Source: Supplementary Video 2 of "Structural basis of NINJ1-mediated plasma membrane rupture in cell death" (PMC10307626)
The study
The authors examine the structure of NINJ1, a small plasma membrane protein, and what it does in cells undergoing programmed cell death, using cultured cells, purified protein and simulations.

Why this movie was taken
It shows mouse bone-marrow-derived macrophages (BMDMs) from Ninj1 knockout (Ninj1–/–) mice; a companion movie shows wild-type cells. Cells were primed overnight with interferon-gamma, then transfected with purified LPS, a stimulus used to trigger pyroptosis through the non-canonical inflammasome. Live confocal microscopy, two panels of the same field: left, DIC (transmitted light, grey); right, fluorescence merge. Green is FITC-annexin-V, which labels phosphatidylserine exposed on the outer leaflet of the plasma membrane. Red is propidium iodide (PI), a DNA dye that cannot cross an intact plasma membrane. White arrows are added by the authors. The printed clock runs from 00:30 to 07:45 h:min over 88 frames, about 5 min per frame if evenly spaced; its zero point is not stated. Scale bar 20 µm.

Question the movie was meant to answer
What happens to the shape and plasma membrane of macrophages lacking NINJ1 in the hours after LPS transfection?

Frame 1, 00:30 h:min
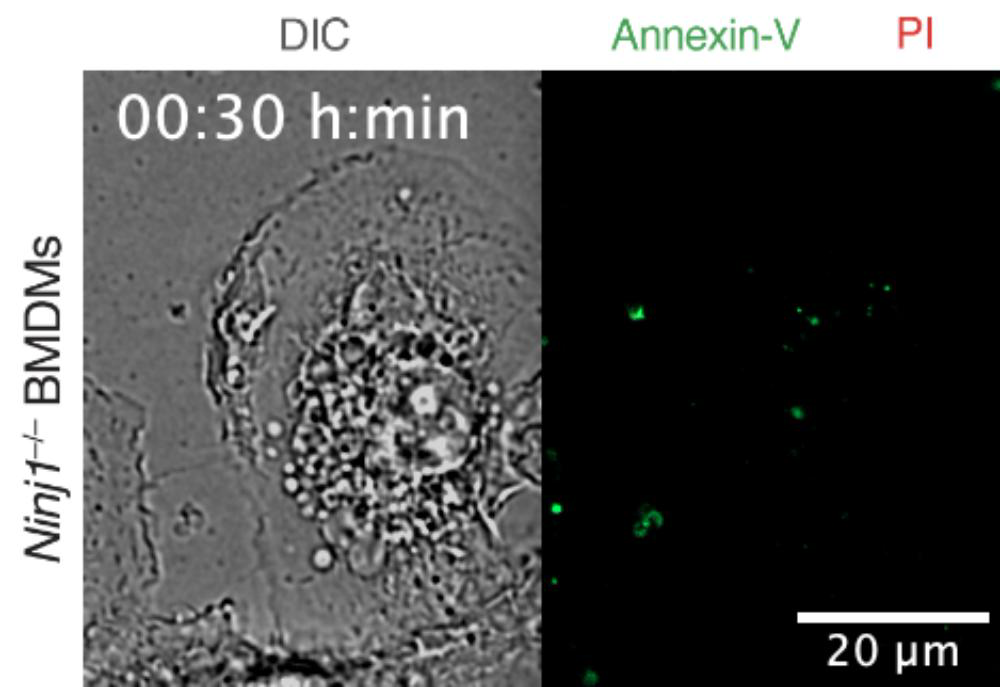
This Ninj1–/– macrophage is still alive, with an intact plasma membrane. It lies flat with a broad, thin lamella around a granular centre packed with vesicles, and its nucleus, with a prominent nucleolus, takes up no PI. The cell outline carries no annexin-V, so phosphatidylserine is still held on the inner leaflet. The few annexin-V spots are isolated: two coincide with debris lying outside the cell, and those over the cell body are probably attached or engulfed fragments, though small patches of exposed lipid cannot be excluded. Parts of neighbouring cells are also in view.

From other work, interferon-gamma raises caspase-11 and guanylate-binding proteins, which help expose LPS in the cytosol to caspase-11. The active protease cleaves gasdermin D, whose N-terminal fragments form plasma membrane pores. Ions and water then move through, the cell swells, and PI and annexin-V can begin to label it. NINJ1 acts later, clustering in the membrane to rupture it and release large contents.

The knockout should leave the gasdermin step in place while removing that last one. The movie therefore asks whether a cell can become permeable (PI in the nucleus) and expose phosphatidylserine while its membrane still holds together, and what shape it then takes.

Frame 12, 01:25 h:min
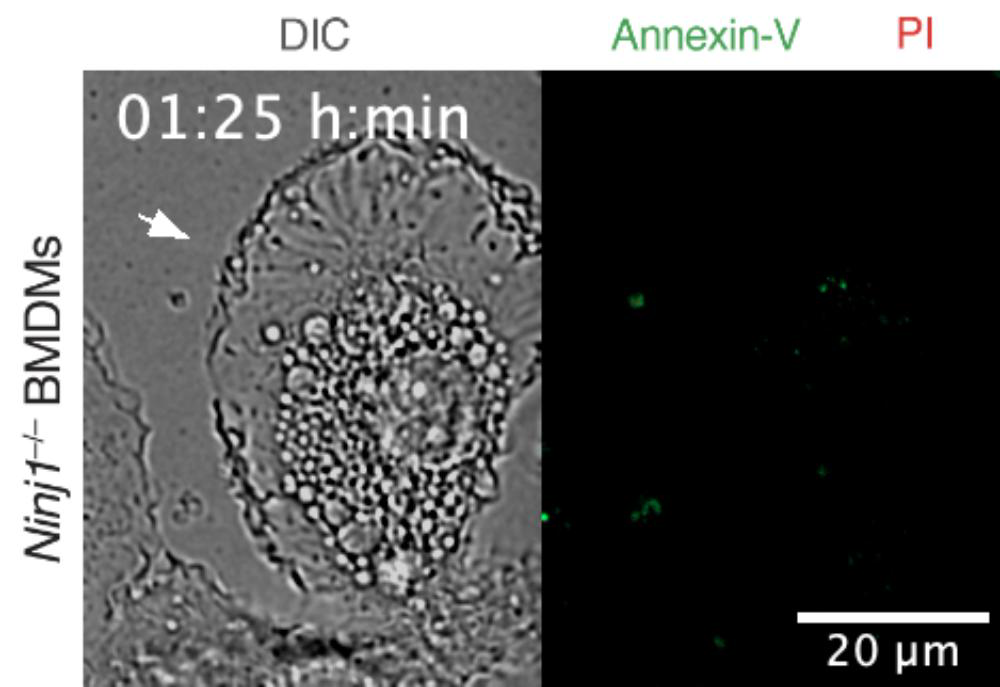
The macrophage is still alive and working actively, with no sign yet that gasdermin pores have breached it: the nucleus excludes PI and the cell outline stays free of annexin-V. Its margin keeps remodelling, throwing up folds and flattening again within 5 to 10 minutes. The authors' arrow, from 01:15, points to one such ruffle, which has settled into a beaded rim by 01:25. Ruffling this fast needs ATP and actin turnover, so the cell is probably still energised.

Inside, rounded vacuoles have become larger and more numerous around the nucleus, a few reaching about 4 µm. Ruffles closing into macropinosomes, which then move inward and fuse, would explain this, though swelling of endosomes or lysosomes after transfection is also possible; focus shifts affect how sharply they appear.

The annexin-V spots over the cell change position while the debris outside stays put, which favours fragments carried on or in the cell over fixed patches of exposed phosphatidylserine.

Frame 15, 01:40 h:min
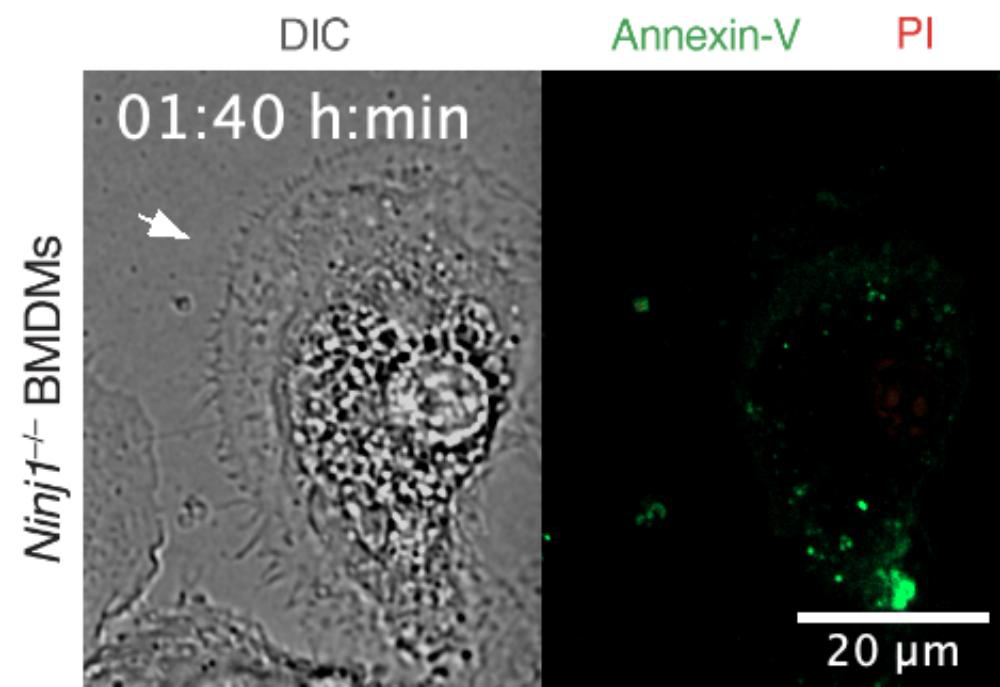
The macrophage has now lost its barrier to small molecules, most likely because gasdermin D pores have opened. By 01:40 PI faintly stains the nucleus, strongest in two spots that are probably nucleoli, since PI also binds RNA. NINJ1 is absent, so this first permeability does not need it.

Phosphatidylserine exposure starts locally: annexin-V lights up the narrowing tail by 01:35, when PI is barely detectable. Within 5 minutes a weak, hazy veil drapes the edge of the thick cell body, about 5 to 10 µm inside the true cell margin, while the thin lamella beyond it stays almost unlabelled. Lipid may be scrambled first over the cell body, or the confocal plane may catch only the membrane sloping up there. Calcium entering through pores could activate a scramblase such as TMEM16F. The bright tail patch may be folded or shed membrane, perhaps from repair. The perinuclear interior stays largely free of annexin-V, so the label is probably still mainly on the outer surface.

Ruffling has stopped. The lamella has become thin and smooth, fringed with fine spikes resembling retraction fibres, which suggests the actin cortex is failing. The larger vacuoles are lost from view and the nucleus looks rounder and sharper-edged, though focus may contribute. The cell has not yet ballooned.

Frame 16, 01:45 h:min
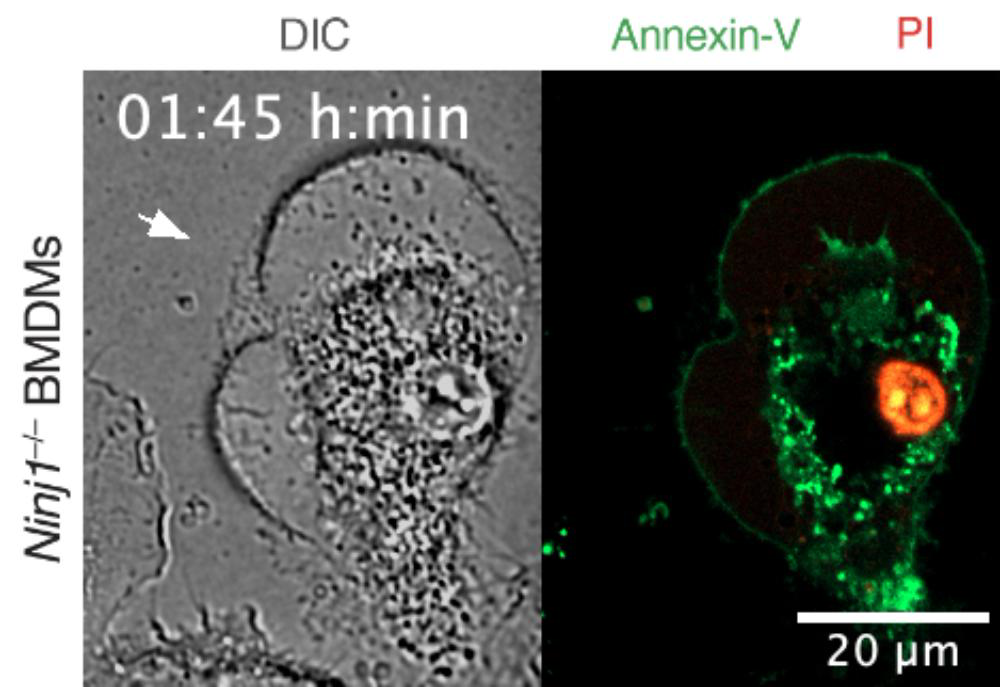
Within five minutes the macrophage has ballooned, the expected result of ions and water entering through gasdermin pores. Two smooth, rounded swellings now stand where the thin lamella lay, so neither pore-driven permeability nor ballooning needs NINJ1. The swellings hold few granules while the organelles stay packed around the nucleus, suggesting that fluid has lifted the plasma membrane off a failed cortex. The notch between them is probably still anchored to the substrate. Unfolding ruffles and lamella could supply the extra membrane.

Annexin-V now traces a thin, unbroken line around both swellings, so phosphatidylserine exposure has spread cell-wide with no visible tear. PI fills the nucleus, brightest in its nucleoli, and faintly tints the swellings, probably by binding cytosolic RNA still held inside.

Annexin-V also clusters around the edge of the granular body. This could be folded or adherent surface membrane, or internal membranes reached by annexin-V (about 36 kDa) entering through pores, which weakens the earlier view that label is mainly on the outer surface.

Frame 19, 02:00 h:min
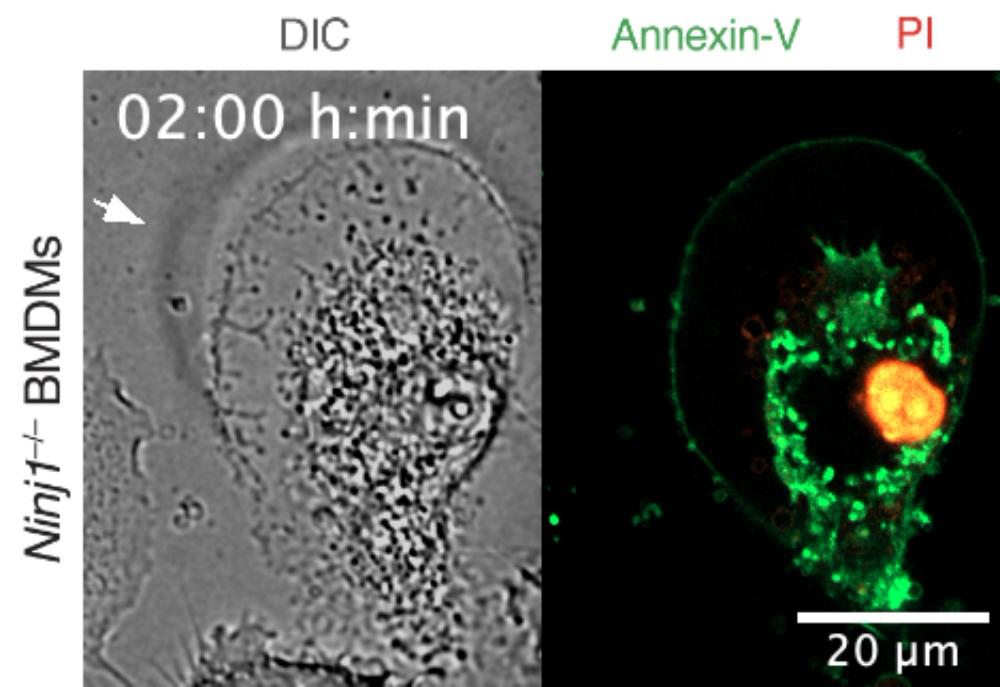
The knockout macrophage keeps swelling without visibly rupturing. The two blebs merge into one balloon by 01:50, so the notch between them has let go, probably as an adhesion or a last stretch of cortex failed. A broad out-of-focus shadow then moves outward past the sharp outline, lying about 4 µm beyond it by 02:00 and still advancing roughly 1 µm every 5 minutes. The sharp outline is therefore probably the attached footprint, and the balloon above overhangs it. Branched strands on the inner side of that outline are probably remnants of the old lamella. Annexin-V still traces an unbroken rim, at a level that seems to lie near the base.

PI now fills the nucleus almost evenly, blurring the chromatin texture, and the nucleus looks slightly larger, consistent with swelling and dye loading. The faint cytosolic PI largely disappears by 01:55. Dilution by inflowing water, RNA breakdown or loss of small RNAs through pores could explain this, so it need not mean a tear.

Small PI-rimmed rings appear around the granular body, possibly rough ER broken into swollen vesicles carrying ribosomal RNA. Annexin-V brightens on the internal clusters, which favours entry through pores but does not exclude folded surface membrane.

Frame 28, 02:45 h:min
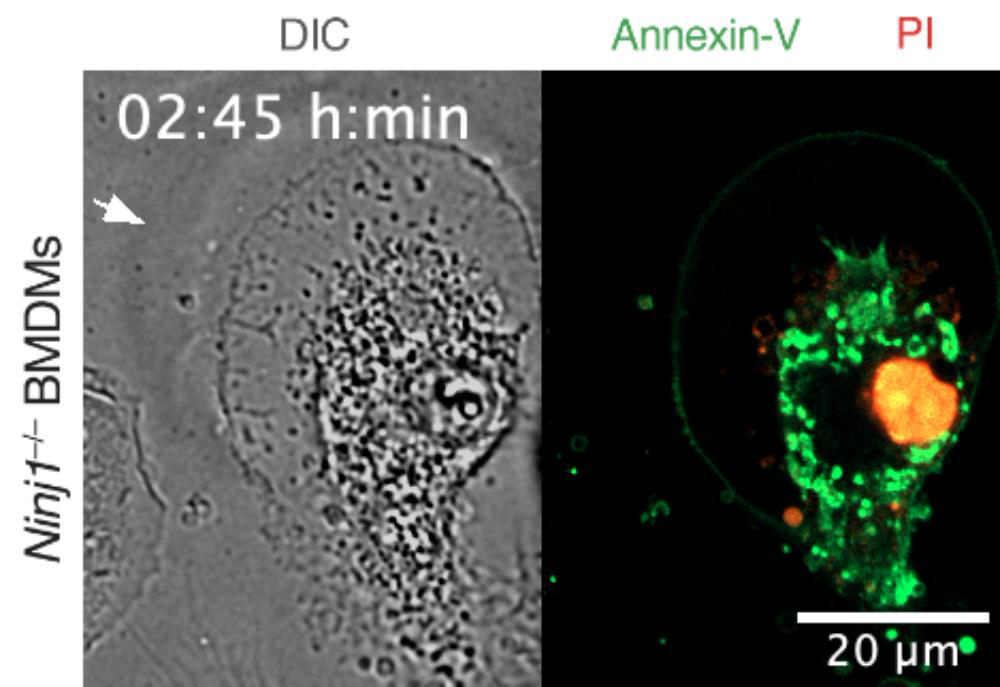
The knockout macrophage goes on ballooning, ever more slowly: an hour after the first swelling its membrane still shows no visible tear. The sharp footprint hardly changes, but the out-of-focus edge of the balloon moves from about 4 to 9 µm beyond it between 02:00 and 02:45, most of this before 02:30, so the cell above its attachment is still expanding. Large proteins trapped inside would keep drawing in water, while membrane tension and solute loss probably slow it. Without NINJ1, such stretching evidently need not rupture the cell.

The annexin-V rim dims steadily from about 02:05 and grows less beaded while internal clusters stay bright, so bleaching alone is unlikely. Small membrane folds may be flattening out as the balloon grows, or the focal plane may cut it differently.

The granular body barely rearranges, suggesting that transport has stopped, whereas nearby cells still move their margins. A trace of annexin-V begins to show beside the nucleus, in the dark area between the clusters. Nucleoli blend further into the PI-filled nucleus, whose visible area grows by about a tenth. One PI-rimmed vesicle near the balloon's base fills with PI by 02:10 and brightens by 02:15; its membrane probably became permeable, exposing enclosed RNA, but other rings stay hollow.

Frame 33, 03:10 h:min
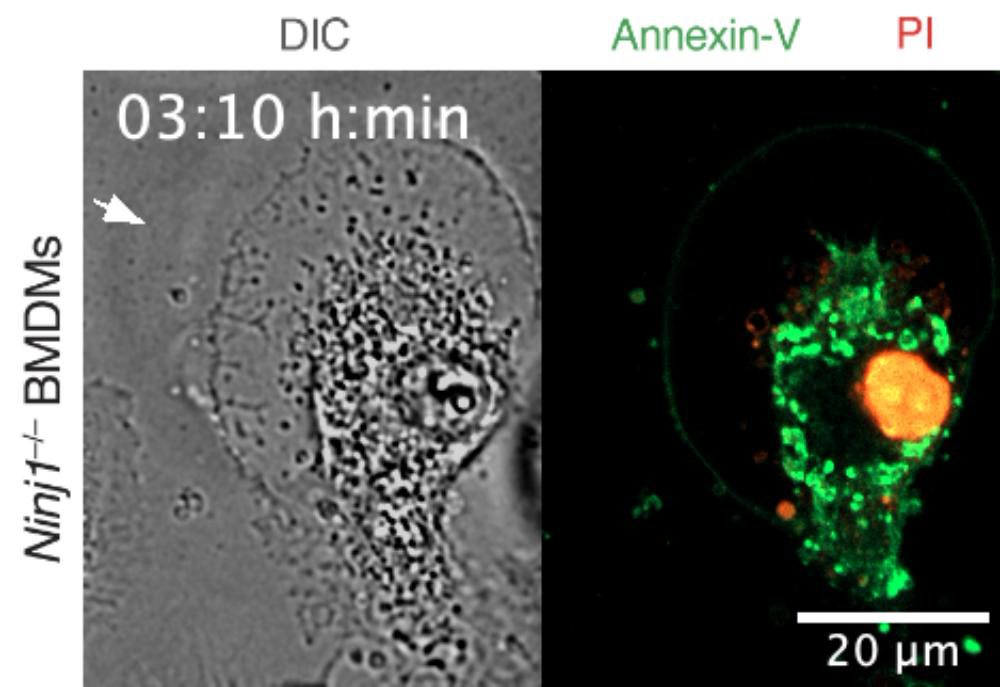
The knockout macrophage stays ballooned: 85 minutes after the first swelling, its membrane still encloses one smooth balloon with no visible tear. Inflation is nearly spent, since the balloon's out-of-focus edge creeps out by less than 1 µm in these 25 minutes and the footprint only shifts with the nearby debris. This fits water entry coming close to balance with membrane tension. The faint annexin-V rim remains traceable, with a few small dots that come and go.

The annexin-V clusters, hollow PI-rimmed vesicles and single PI-filled vesicle stay in place, as expected of a cell without active transport. Annexin-V nevertheless roughly doubles in the dark area beside the nucleus, though it is still faint there, so the probe is probably working its way deeper. The nucleus also enlarges: its PI-filled area, about 60 µm² at 02:00, reaches about 70 µm² and its indentation becomes shallower. It is probably swelling slowly as the dead cell takes up water, though focus may contribute; the indentation formed only after ballooning began, which argues against cytoskeletal pulling.

By contrast, a neighbouring macrophage advances, pulls back and spreads a thin margin within minutes, without annexin-V or PI. It is evidently alive, which argues against a general toxic effect on all cells at this time.

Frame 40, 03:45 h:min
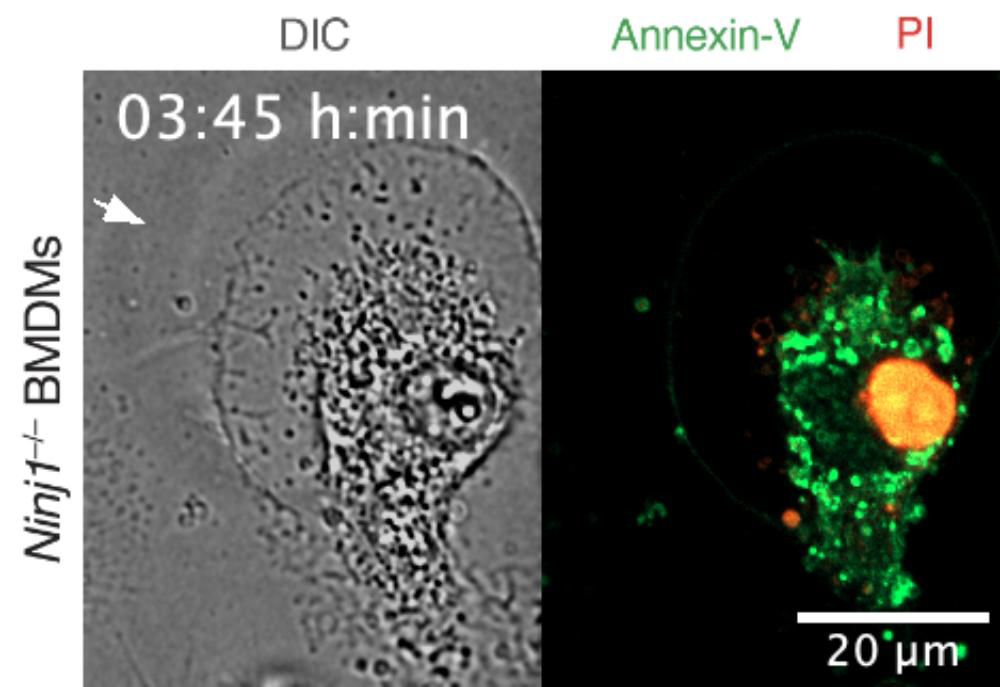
The knockout macrophage keeps its unruptured balloon for another 35 minutes, while annexin-V reaches deeper into the cell. The area beside the nucleus, only faintly labelled at 03:10, more than doubles its signal and resolves into a mesh with tiny rings. This probably reflects annexin-V that has entered through pores binding phosphatidylserine on the cytosolic face of endosomes, Golgi or other membranes. It strengthens the case for internal labelling over folded surface membrane, although a small focus change could contribute.

The balloon's rim dims further but remains traceable around a steady outline, and one bright dot on it persists from 03:15, perhaps a membrane fold or a small attached vesicle. Bleaching, focus or loss of bound annexin-V could explain the dimming; no tear is evident.

A thick, smooth-edged cell lies against the nuclear side until 03:35 without annexin-V, then moves out of view. At 03:40 another neighbour's frilly margin, just beyond the tail, carries annexin-V, but it has left the view by 03:45. That neighbour may be starting to die too, since its margin was almost unlabelled a few minutes before, but its fate is unseen.

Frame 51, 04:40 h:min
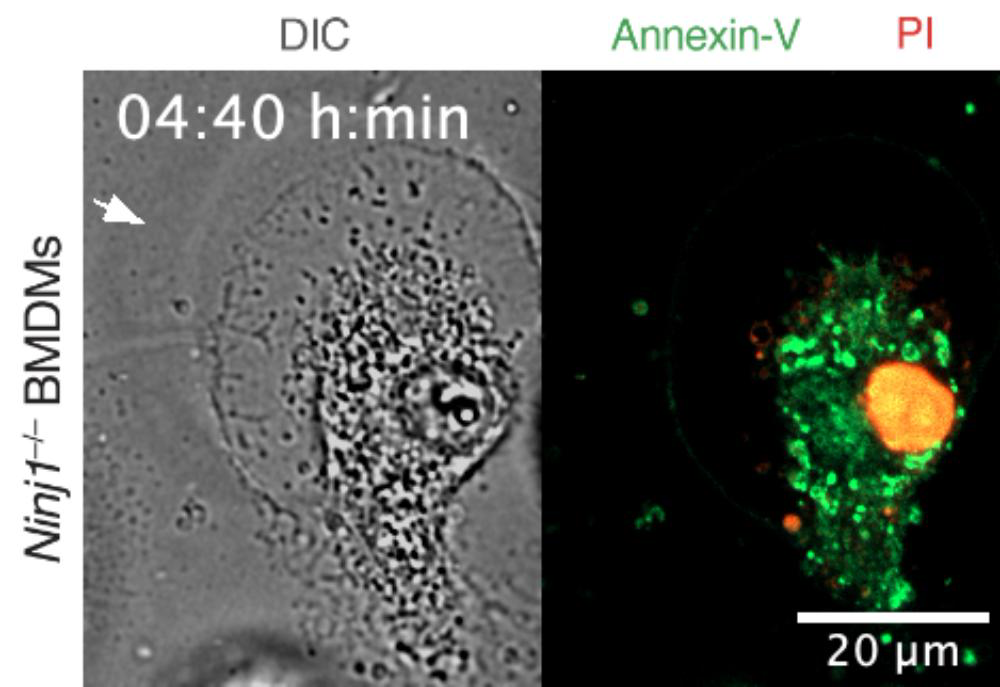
Nearly three hours after it first swelled, the knockout macrophage still holds its balloon, while the membranes beside its nucleus continue to gain annexin-V. That region fills gradually, with the clearest gain after 04:10, roughly doubling over the interval as its tiny rings merge into a brighter mesh. The neighbouring clusters and PI-filled nucleus barely change, so a focus shift is now a weaker explanation. A juxtanuclear site suggests Golgi or recycling endosomes; in other cells recycling endosomes are rich in phosphatidylserine on their cytosolic face (PMC8740049). Diffusion across a few micrometres should take seconds to minutes, so the delay probably reflects slow entry with binding at nearer sites first, or membranes here gradually exposing phosphatidylserine as they break down.

The balloon's outline stays put without a visible tear. Its annexin-V rim becomes barely traceable, and the persistent bright dot on it is last seen at 04:25; it may have detached, flattened or lost its label.

A thick, domed object, probably a rounded neighbour, enters beyond the tail by 03:50, partly withdraws after 04:10 and then stays still. From about 04:05 its edge gives a weak, blurred annexin-V glow, without evident PI. It may be the neighbour whose margin exposed phosphatidylserine at 03:40, now rounded and dying, although that link is a guess.

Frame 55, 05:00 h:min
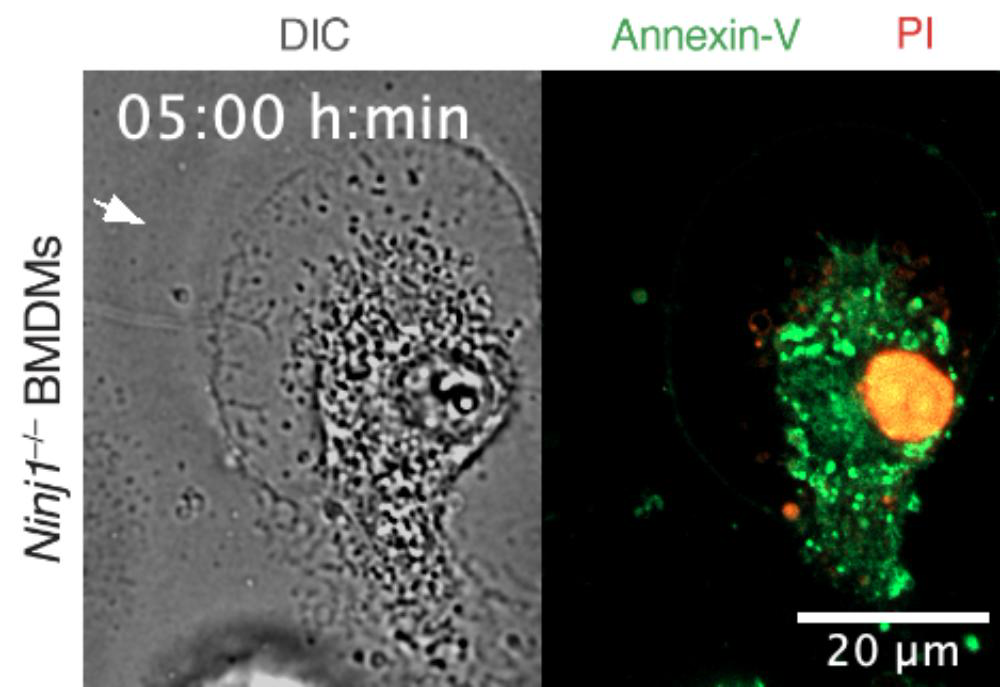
The knockout macrophage barely changes over these 20 minutes, and that persistence is itself informative: more than three hours after ballooning began, its leaky plasma membrane still encloses the swollen cell without a visible tear. The whole field drifts slightly, but the balloon keeps its size and shape, its out-of-focus edge still about 10 µm beyond the footprint. Its annexin-V rim remains just traceable, with small dots that come and go between frames, so the earlier dimming has not ended in an obvious gap.

Inside, the annexin-V mesh beside the nucleus gains little more signal and levels off by about 04:50. The available phosphatidylserine there may be approaching saturation, or the membranes may have stopped exposing more. The annexin-V clusters, hollow PI-rimmed vesicles and PI-filled nucleus keep their relative positions, as expected without active transport. The retained PI signal shows that nucleic acid remains in the nucleus, but it does not measure how much soluble protein has leaked out.

A thin thread anchored at one point on the balloon's outline, perhaps a retraction fibre or a neighbour's process, changes angle between frames. No parent cell is visible, so it could be swaying passively rather than crawling.

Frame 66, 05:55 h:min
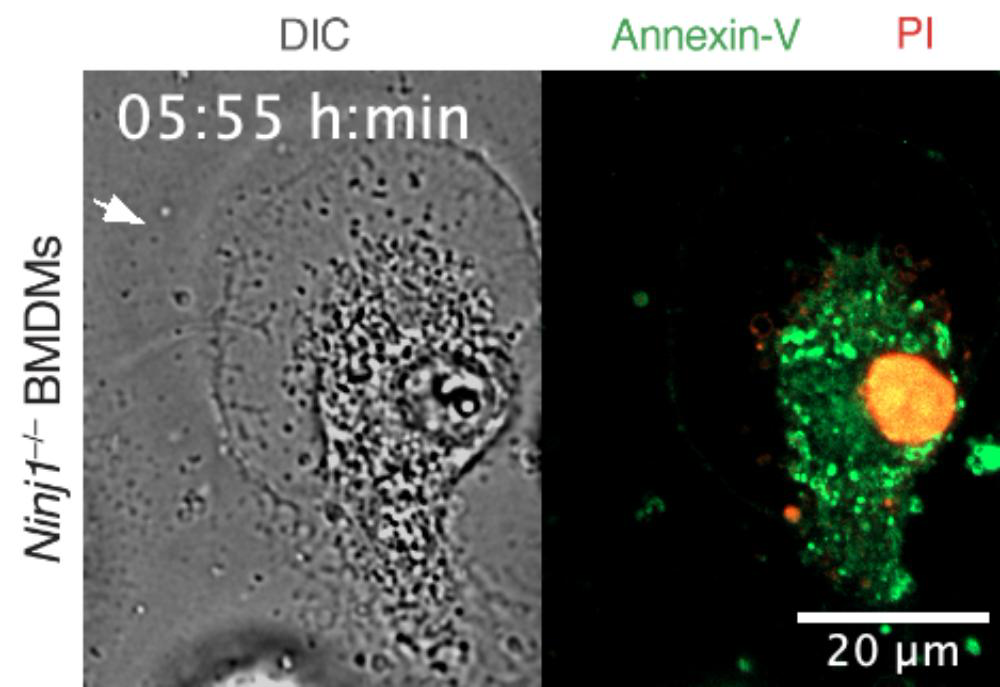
The knockout macrophage remains an intact-looking, permeable balloon more than four hours after it first swelled. Its outline and branched lamella remnants stay in place, so membrane failure in this cell is not merely delayed by an hour or two. The balloon's out-of-focus edge lies within about 1 µm of where it was an hour before, so any deflation is slight. The annexin-V rim has faded to scarcely traceable fragments, but the unchanged outline argues against collapse or a large tear; small breaks or leakage of soluble protein cannot be judged from these markers.

Inside, the juxtanuclear annexin-V mesh has stopped gaining and now dims a little, as the older clusters do. The shared decline suggests bleaching or slow loss of label, with new binding at an end. PI remains in the nucleus.

The one new event lies outside the granular body. Phosphatidylserine-bearing vesicles appear near the nucleus-to-tail margin by 05:20, become a cluster with hollow annexin-V rings by 05:35, then pack together by 05:55. They carry no evident PI, and no connection to this cell is visible. They are probably blebs or fragments from a neighbour, perhaps a dying one, but their source is out of view. The thread beside the balloon still changes its angle, which need not mean active movement.

